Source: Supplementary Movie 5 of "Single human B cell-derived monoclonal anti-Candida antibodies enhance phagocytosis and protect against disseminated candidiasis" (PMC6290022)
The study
The authors clone antibodies from single B cells of people who had recovered from Candida infections, and test how these antibodies bind fungal cells and whether they affect how macrophages deal with them.

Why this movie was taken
It is the no-antibody control for a set of live-imaging phagocytosis assays. Live wild-type C. albicans yeast (strain CAI4-CIp10), stained with FITC (green), were pre-incubated with saline and added to J774.1 mouse macrophages at three fungal cells per macrophage. The macrophages were loaded with LysoTracker Red, a dye for acidic compartments (shown magenta). The grey background appears to be a transmitted-light image. Single panel, spinning disk confocal microscope, 37 °C, one image per minute; the movie covers the first 60 min. A clock is printed at top right but is hard to read. Scale bar 17 µm.

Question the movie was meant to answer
Without antibody, how do the macrophages and the fungal cells behave over the first hour, and are fungal cells taken up, how many and when?

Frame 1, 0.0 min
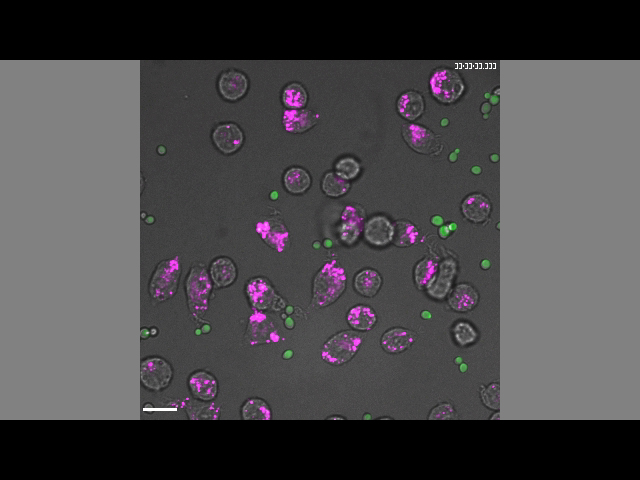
This is an encounter between J774.1 macrophages and live *C. albicans* without antibody, so uptake must rely on direct recognition of the fungal wall. In other work, macrophages bind wall mannans and exposed β-glucan through lectin receptors such as the mannose receptor and dectin-1. Actin then drives a membrane cup around the yeast, and the sealed phagosome acidifies and fuses with lysosomes. The fungus can counter this: at 37 °C, usually helped by serum, yeast switch to hyphae, which can stretch or pierce the phagosome. The control asks how much capture occurs without an antibody linking fungus to Fc receptors.

At the start, the two populations are still largely separate. The FITC-stained fungi are ovoid yeast, several with buds and none with an obvious hypha; most lie free between macrophages, and none is clearly inside one. Only about 22 stained bodies, buds included, are in focus against some 35 macrophages, far below the three-to-one added, perhaps because many have yet to settle. The macrophages range from round to spread and polarised, some with ruffled edges that could sweep up particles. One ruffled cell already lies beside a small yeast cluster. LysoTracker marks abundant acidic vesicles, probably lysosomes and late endosomes, in most macrophages, but their load varies widely.

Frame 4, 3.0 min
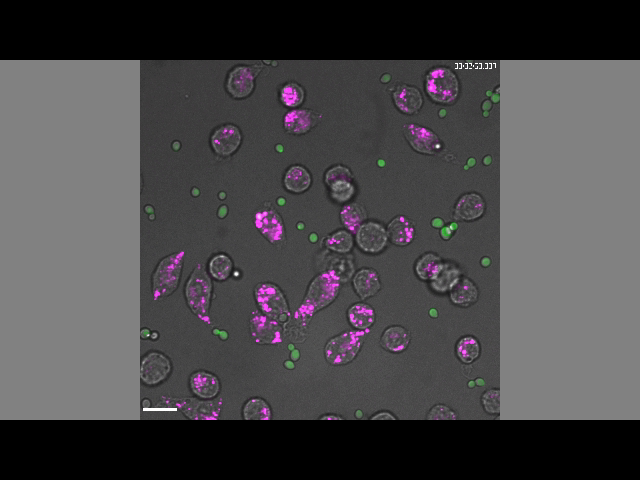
The macrophages are actively probing, and one makes the first probable capture. The ruffled macrophage beside the small yeast cluster touches a stained yeast with its ruffle at 1 min; by 2 min the yeast sits in a notch at its edge, and by 3 min its outline lies inside the cell margin. This fits an actin-driven phagocytic cup closing in about two minutes, although sealing is unproven. The yeast's FITC falls to about a tenth between 1 and 2 min. FITC is quenched at low pH, but this drop begins at the edge, before any acidic vesicles gather, so a change of focus may contribute. The other cluster members remain outside.

The teardrop-shaped macrophage across from it pushes a broad, ruffled front toward the same cluster over about two minutes. LysoTracker-positive vesicles stream into this extension behind the ruffle, so the cell is probably reorganising its cytoplasm along its new axis, with actin polymerisation driving the front.

Another macrophage near the lower right extends a ruffle toward a budding pair without holding it. More yeast have come into view, probably by settling, and many move about 2 µm in a minute, consistent with loose attachment. No hyphae are evident.

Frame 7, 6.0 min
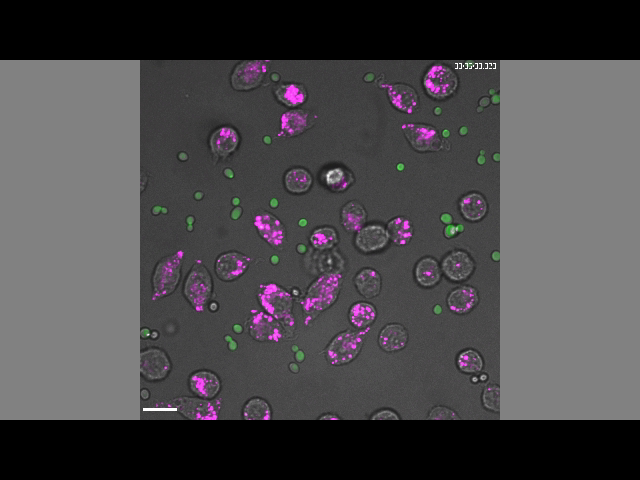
The first capture goes deeper while other macrophages turn from round to polarised and reach for fungus without success. The ruffled macrophage holds its yeast within a short process at 4–6 min; the body has no FITC left, and LysoTracker is now about four to seven times stronger around it than in the nearby cytoplasm. Acidic vesicles are therefore gathering on the body, which fits early phagosome maturation, though the rim is patchy rather than a complete ring.

A rounded macrophage left of centre spreads and sends a thin protrusion toward a nearby yeast, with LysoTracker-positive vesicles shifting to that side. Another near the top extends a vesicle-containing process toward a yeast. Both yeast stay outside; a central macrophage almost touches a third at 4 min, but they have separated by 6 min. Probing is probably actin-driven, and contact without antibody may often be too brief to start a phagocytic cup.

The teardrop macrophage has withdrawn its broad ruffle, leaving the rest of the cluster uneaten. At lower right, the free budding pair loses FITC at 4 min and one cell regains it at 5 min without being engulfed, so focus alone can also dim a yeast. The fungi remain yeast-form.

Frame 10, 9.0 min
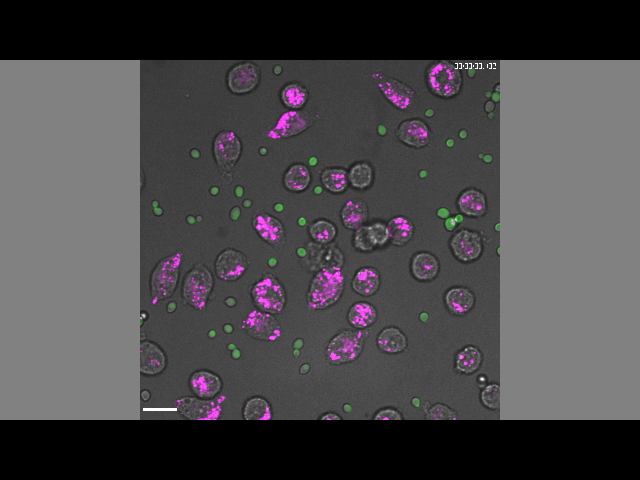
The macrophages mostly fail to hold what they touch, but two now bring fungus in. The ruffled macrophage retracts its process at 7 min and rounds up with its yeast inside, LysoTracker still concentrated around the body. At lower right, an edge macrophage reaches the unstained budding pair at 7 min and overlaps one cell at 8 min; at 9 min a bright body lies inside its margin while the other is still outside, so it has probably taken half of the pair.

Other contacts fail. The left-of-centre macrophage keeps its thin protrusion until 8 min, then withdraws it and rounds up without a yeast. The upper macrophage stretches its LysoTracker-filled process further, but no yeast remains at its tip. Another at upper left builds a long ruffled extension, also empty. Most yeast change position, so many are probably unattached. One stays against a flattened macrophage throughout without being enclosed, so lasting contact alone has not triggered visible uptake.

In the centre, a rounded macrophage with little LysoTracker signal becomes two-lobed from 7 min, perhaps cytokinesis, although overlapping cells sliding apart would look similar. The daughter buds of two pairs now have FITC-poor tips, probably new wall laid down after staining, but no tube is evident yet.

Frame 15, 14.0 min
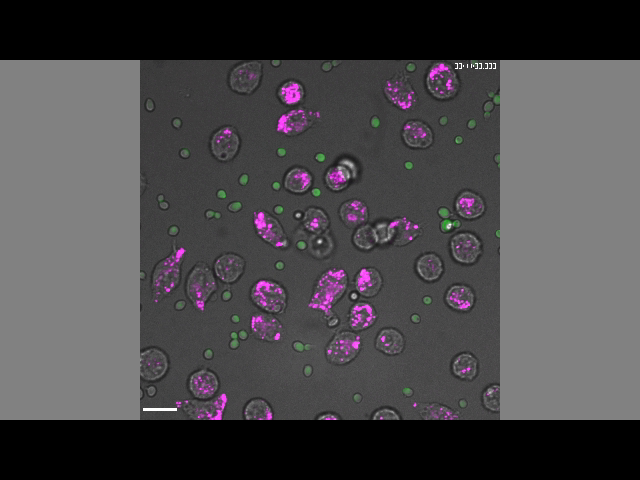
Captures remain few, and another begins as the edge macrophage finishes its pair. At lower right, that macrophage draws in the second cell by 11 min, and two bright bodies lie within its outline at 11–12 min, both cells of a budding pair taken in about four minutes. The large, LysoTracker-rich cell below the central group then sends out a ruffled process at 14 min that clasps a yeast lying free just beyond its edge since 12 min. That body has little FITC at 14 min, but no LysoTracker ring surrounds it and it sits at the process tip, so this is best read as a forming phagocytic cup, with sealed uptake unproven.

A failed contact shows that dimming need not mean acidification. A central macrophage extends a small process toward a yeast at 10–11 min. From 12 min an unstained body sits in the same place, still outside, and its bright centre and dark rim suggest it has left focus.

The upper-left macrophage withdraws its ruffle and rounds up with clear vacuoles at that end, probably macropinosomes of swallowed fluid. The central two-lobed cell shows no narrowing bridge, making overlapping cells likelier than cytokinesis. Most fungi remain free, but in the pair below centre and the pair at upper right the daughter buds now carry tapering, FITC-poor tips, probably the first germ tubes.

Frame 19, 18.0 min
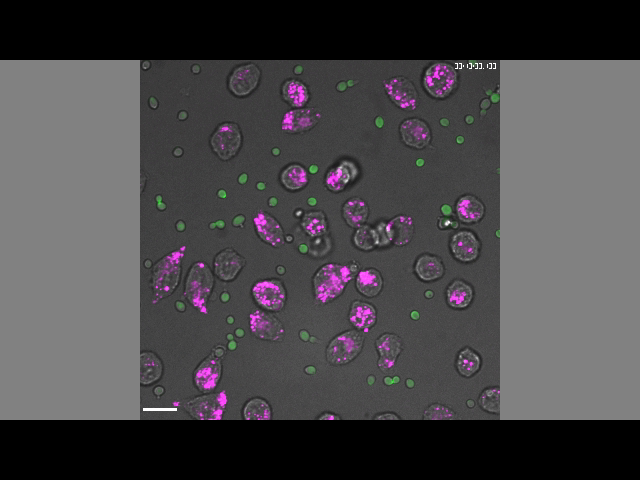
The large LysoTracker-rich macrophage probably completes its uptake: it pulls the clasped yeast to its margin at 15 min and resolves its process by 16 min, with no yeast left outside. Actin probably drove this retraction, but no phagosome is distinguishable among its vesicles. The cell then repolarises, streaming acidic vesicles toward another yeast at its opposite end and reaching it by 18 min. The lower-left macrophage likewise elongates and holds a yeast at the tip of its process, not yet drawn in.

The first of these new targets loses FITC at 17 min and the second fades over 17–18 min, both before enclosure. The free cluster at the right also dims and partly recovers by 18 min, so focus can explain such dimming.

The yeast taken in the first minutes still lies in its round macrophage left of centre, with a faint, uneven LysoTracker rim, probably in an acidifying phagosome. Most fungi remain free. On the pair below centre, the FITC-poor tip of the daughter bud is now a thin, tapering germ tube, so filamentation has begun.

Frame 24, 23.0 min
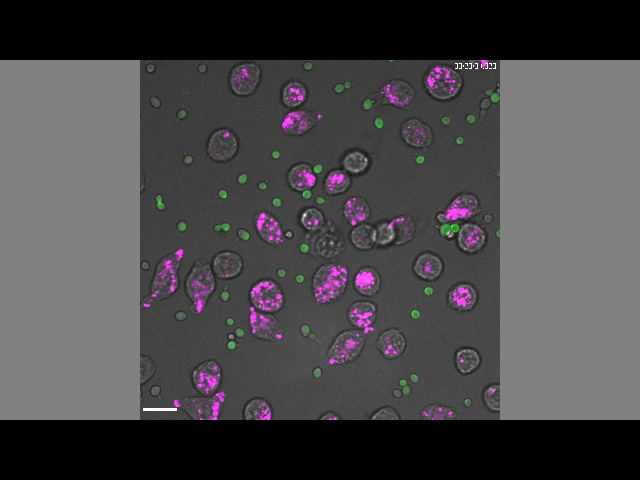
Two captures now progress to uptake without antibody. The large LysoTracker-rich macrophage draws in its second yeast: FITC appears inside its margin at 19 min, is clear at 20 min, fades at 21 min and is gone by 22 min. The lower-left macrophage retracts its process and pulls its yeast inside by 19–20 min, where FITC recovers before vanishing at 21 min. Here the body's outline stays plainly visible in a vacuole, with patchy LysoTracker beside it by 23 min, so acid quenching is a good explanation. The recovery inside both cells still shows that focus contributed to the earlier dimming.

In the central group, a macrophage presses against the out-of-focus yeast beside it from 20 min, and by 23 min only a bright crescent remains at its edge; uptake is possible, but the yeast may lie on top. At the right, the upper macrophage massses acidic vesicles toward the cluster, where one FITC-poor yeast now touches its tip, and the lower one ruffles toward a loose yeast at 22 min. By 23 min, a macrophage toward the upper right reaches another yeast with a ruffled process.

The germ tube below centre lengthens, thin, tapering and FITC-poor, as expected of new, unlabelled wall. Free fungi now shift only about 0.4 µm in a minute, against 2–3 µm in the first 12 min, so most have probably settled and stuck.

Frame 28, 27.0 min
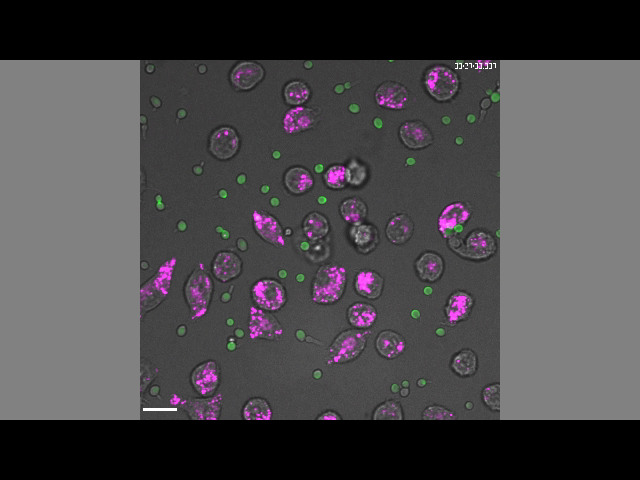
Unopsonised uptake continues, and two captures are fast. The upper-left macrophage of the central group reaches a bright yeast just below it by 24 min; the yeast loses much of its FITC in the process, lies inside the cell margin at 25 min and can no longer be seen by 26 min. At the right-hand cluster, the lower macrophage clasps the loose yeast it had been ruffling toward in a clear cup at 24 min and has it inside by 25 min, where a round body persists. Both are probably actin-driven engulfment, but neither shows a complete LysoTracker ring.

The upper macrophage of the cluster also covers the FITC-poor yeast at its tip by 25 min, probably taking it in, and then partly overlaps a stained one, with acidic vesicles massed beside it. The lower macrophage next wraps a long curved process around another FITC-poor body by 27 min, possibly a second phagocytic cup, not yet sealed. The macrophage toward the upper right instead retracts and rounds up while its target moves away by 25 min.

Meanwhile, the germ tube below centre lengthens toward the elongated macrophage. Several other free yeast now bear thin, FITC-poor projections, probably germ tubes, so filamentation is outpacing clearance of many free cells.

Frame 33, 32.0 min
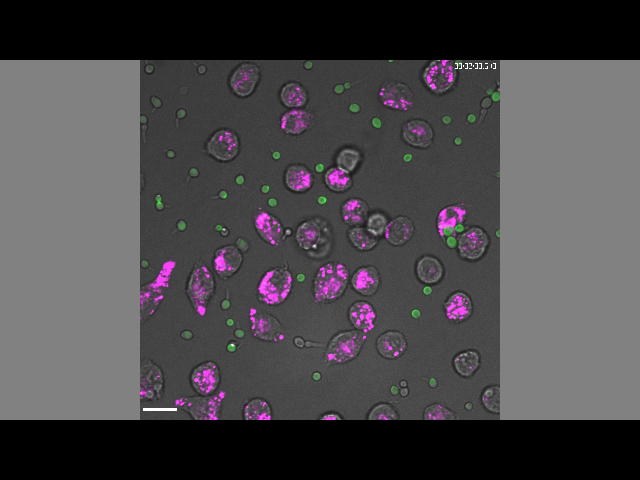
Uptake without antibody spreads to several macrophages at once, most captures taking only a minute or two. At the lower-left edge, a macrophage advances over two neighbouring fungi, one bearing a germ tube: the mother lies within its outline at 30 min, the tube still protrudes at 31–32 min, and acidic vesicles mass against the other body. The LysoTracker-rich macrophage left of centre, which took the first yeast of the movie, spreads onto the nearer of two adjacent yeast by 30 min; weak FITC shows just inside its margin, then disappears by 31 min while the outline remains. The second yeast stays free. At lower right, a macrophage brings a yeast to its edge at 28 min, has no yeast outside by 30 min and rounds up. In the centre, the long-standing free yeast dims at 28 min and lies unstained within an advancing macrophage's outline at 29 min, so it too was probably taken. Actin-driven engulfment fits all of these, but none shows a complete LysoTracker ring.

The possible phagocytic cup at the right-hand cluster fails: its process withdraws by 28 min, and the body inside reappears FITC-positive outside, so focus probably explained its dimness.

Below centre, the germ tube now meets the elongated macrophage. Its mother cell abruptly loses FITC at 30 min while still outside, so acidification is not the cause.

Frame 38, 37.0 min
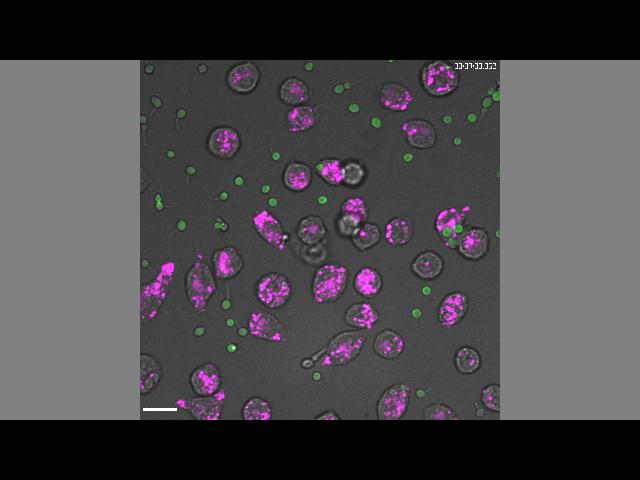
The macrophages capture several more fungi without antibody, and one cell feeds for a third time. The LysoTracker-rich macrophage left of centre takes the neighbour it had left behind: that yeast is free at 33 min, clasped and unstained in a ruffle at 34 min, and inside a rounded-up cell by 37 min. To its upper left, another macrophage has an oval yeast inside its margin at 33 min; FITC fades at 34 min and is gone by 35 min, while the body stays visible in a vacuole, so acid quenching is likely, although LysoTracker beside it is only patchy. At lower right, a macrophage reaches a budding group of three at 35 min, covers it by 36 min and has drawn most of it in by 37 min. At the lower-left edge, the germ tube left protruding is drawn in by 33 min. All fit actin-driven uptake. The upper central macrophage only reaches its long-standing yeast neighbour at 36–37 min.

The elongated macrophage holds the germ tube's tip and the mother cell swings along with it, suggesting firm attachment but incomplete engulfment. The mother's FITC returns briefly at 36 min, supporting focus rather than acid quenching. Another germ tube now reaches the macrophage that has just eaten the oval yeast, while the three stained yeast at the right-hand cluster remain FITC-positive.

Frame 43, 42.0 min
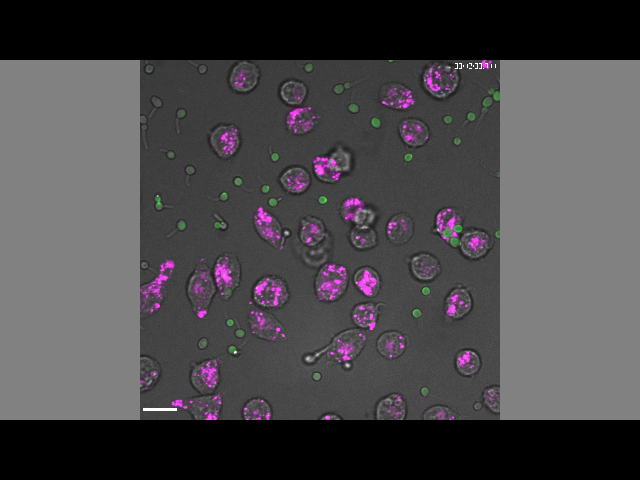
A macrophage swallows a filamenting fungus whole without antibody, the clearest uptake so far. It is the left-hand cell that had just eaten an oval yeast, still visible in a vacuole at its other end, so a loaded macrophage can feed again within minutes. It holds the germ tube's tip until 39 min and stretches toward it at 40 min. By 41 min a sleeve of cytoplasm, with LysoTracker-positive vesicles massed at its base, runs along the tube to the mother cell. By 42 min the mother lies inside the rounded-out lower end. Contact was slow, but engulfment took about two minutes, probably by actin pushing membrane along the filament and then pulling it in. Weak FITC persists inside and no LysoTracker ring surrounds it, so maturation is not yet evident.

At lower right, the macrophage that covered the budding group now contains it, with two bodies visible inside and no stained fungus left outside. In the upper central macrophage, the yeast's FITC sits at the margin until 38 min and is lost by 39 min, probably through uptake, though focus could contribute. The elongated macrophage still grips its germ tube, but the mother stays outside, so a firm hold does not guarantee completion. The right-hand cluster remains FITC-positive against its macrophages, and many germ-tube-bearing cells remain free.

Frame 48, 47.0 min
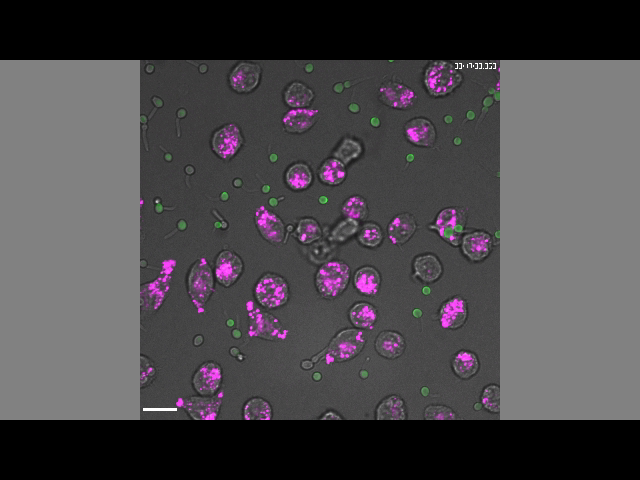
Uptake slows over this interval, with one new probable capture. At the right-hand cluster, the third yeast keeps steady FITC to 44 min, loses about two thirds at 45 min and all of it by 46 min, yet its oval outline stays in place inside the upper macrophage's margin with acidic vesicles beside it. This fits enclosure followed by acid quenching, although a shift out of the thin fluorescence plane is possible. One of its two stained neighbours has grown a germ tube that now reaches the adjoining macrophage, so it is held between two cells and completed by neither.

The left-hand macrophage that swallowed the filamenting fungus rounds up by 47 min, and FITC at its lower end is gone from 43 min. Acid quenching or a move out of focus could explain this; no LysoTracker ring separates them.

The elongated macrophage still grips its germ tube. From 45 min LysoTracker-positive vesicles gather at the tube's base, probably carried toward the contact, but the mother stays outside. A refractile body touching the same cell's underside at 42 min slips away by 43 min, FITC-positive and with its own germ tube: a fungus that was out of focus and never firmly held.

Between two central macrophages, another germ-tube-bearing cell is touched but not taken. Most free fungi persist.

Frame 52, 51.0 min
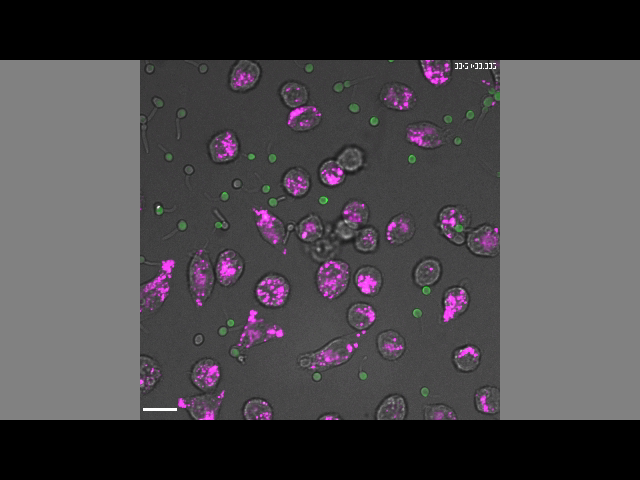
The elongated macrophage advances again over its germ-tube-bearing fungus after long holding only the tube. Its cytoplasm spreads along the tube from 48 min, reaches the mother cell by about 50 min and by 51 min surrounds it with a ruffled edge. The mother barely moves, so the macrophage probably advances by actin-driven membrane extension along the filament rather than reeling it in. The mother sits at the tip, with closure unproven. LysoTracker-positive vesicles move forward with the cell body and begin to arrive beside the mother at 51 min, while a few stay in the drawn-out rear, so acidic compartments are following the forming phagosome.

At lower right, the edge macrophage that ate the budding pair clasps a stained, germ-tube-bearing yeast at 48–49 min and has none outside by 50 min. At the right-hand cluster, the upper macrophage withdraws its pointed process and rounds up between 50 and 51 min. A second yeast there loses FITC over these minutes, probably through uptake, although focus remains possible; the third stays as an unstained oval body at the lower margin, and the germ-tube-bearing one stays FITC-positive.

The left-hand neighbour below the central group sends a process down to a cluster of germ-tube-bearing fungi and holds one at its tip by 51 min. A LysoTracker-poor macrophage ruffles over a yeast at 50 min without drawing it in. Many germ-tube-bearing fungi remain free.

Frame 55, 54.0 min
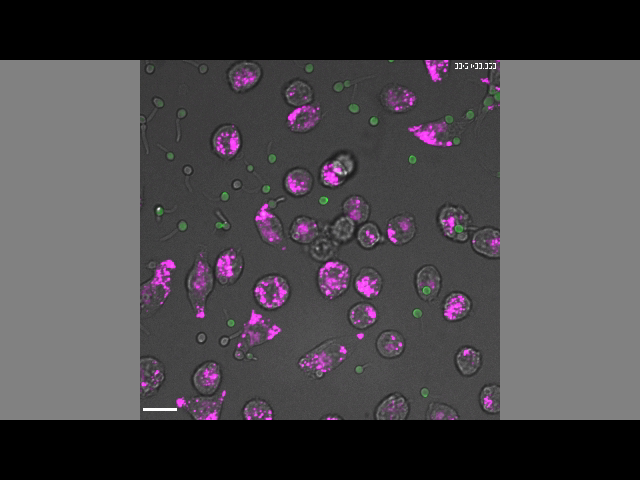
Uptake without antibody picks up again in several places. Between the central macrophages, the round cell advances over the germ-tube-bearing fungus that had only been touched before. It covers the mother by 52 min with the tube still protruding; by 53 min no tube remains outside, and a ring-like body persists inside. The polarised neighbour loses this target, then reaches another germ-tube-bearing cell by 54 min. At the left edge, a LysoTracker-rich macrophage that a germ tube had grown into begins to haul the fungus in: the mother swings inward at 53 min and lies unstained against the cell at 54 min.

The elongated macrophage keeps its first mother cell just inside its tip, now with acidic vesicles clustered beside it, so lysosomes may be arriving although closure is unproven. It also throws a ruffle over a free yeast beneath it at 53 min and has pulled it to its margin by 54 min. Its retracting rear leaves LysoTracker-positive material behind.

At right, the LysoTracker-poor macrophage spreads over a yeast that lies within its outline from 53 min. The yeast stays bright and does not move as the macrophage advances, so this may be overlap with a fungus stuck to the surface rather than uptake. The upper-right macrophage spreads a vesicle-poor front onto two yeast, probably an actin-rich lamella, but neither is clearly enclosed.

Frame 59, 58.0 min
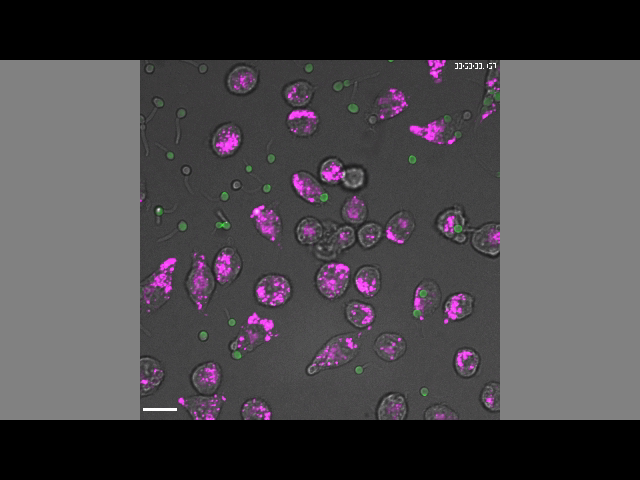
Macrophages still start and finish captures near the end of the hour, and cells that already hold fungus keep hunting. The elongated macrophage completes a second one: its new yeast shows weak FITC inside the margin at 55 min and only an unstained outline at 56–57 min. The left-edge macrophage has its germ-tube-bearing fungus inside at 55 min, FITC faint and gone by 56 min. The polarised macrophage left of the central group covers its target more slowly: the mother overlaps its vesicle-rich end at 56 min, the tube still projects at 57 min, and both are nearly hidden by 58 min. This fits engulfment, perhaps with rapid acidification, though focus loss is possible.

The LysoTracker-poor macrophage moves on past its first yeast, which stays bright and nearly still, and sends acidic vesicles toward a second, germ-tube-bearing one, reaching it by 57–58 min. Above the central group, a round macrophage puts out a thin protrusion at 56 min, then elongates until a yeast sits at its edge. One near the top holds an unstained body at its tip from 56 min. The left-hand neighbour below the central group grips a germ tube and drags its mother against its edge by 56 min, beside another fungus at its tip.

The elongated macrophage's rear material is joined to it by a string of LysoTracker-positive vesicles, probably a retraction fibre. Its first mother cell still bulges at the opposite tip, so closure there is doubtful. Many filamenting fungi remain free.

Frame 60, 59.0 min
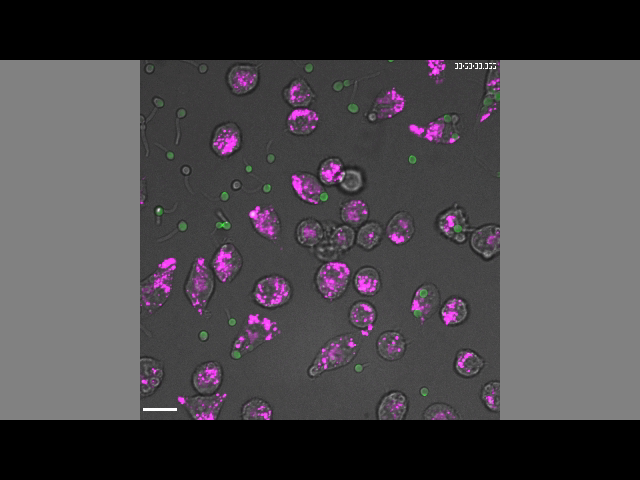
As the hour ends, macrophages are still drawing in fungus without antibody. The upper-right macrophage pulls an unstained yeast-sized body about 5 µm inward, up against the FITC-stained yeast at its front, as that front shortens. This fits actin-driven retraction of an attached target, with enclosure unproven. The LysoTracker-poor macrophage now overlaps most of its second yeast beside clustered acidic vesicles. Its first yeast is as bright as when it was free and has shifted only 1–2 µm while the macrophage advanced about 15 µm across it, so it is more likely overlapped and stuck to the surface than held in a phagosome.

At the upper right edge, a macrophage that has come in from outside the field spreads along a cluster of filamenting fungi, acidic vesicles lining its front, without enclosing them. The macrophage near the top still holds its unstained body at its tip, the yeast above the central group remains at its macrophage's edge, and the elongated macrophage still has a body at its tip, so closure there remains doubtful.

Over the hour, uptake was real but piecemeal: contacts often failed, while successful engulfment usually took a few minutes. Many germ-tube-bearing fungi remain free, and focus loss and overlap prevent an exact count.

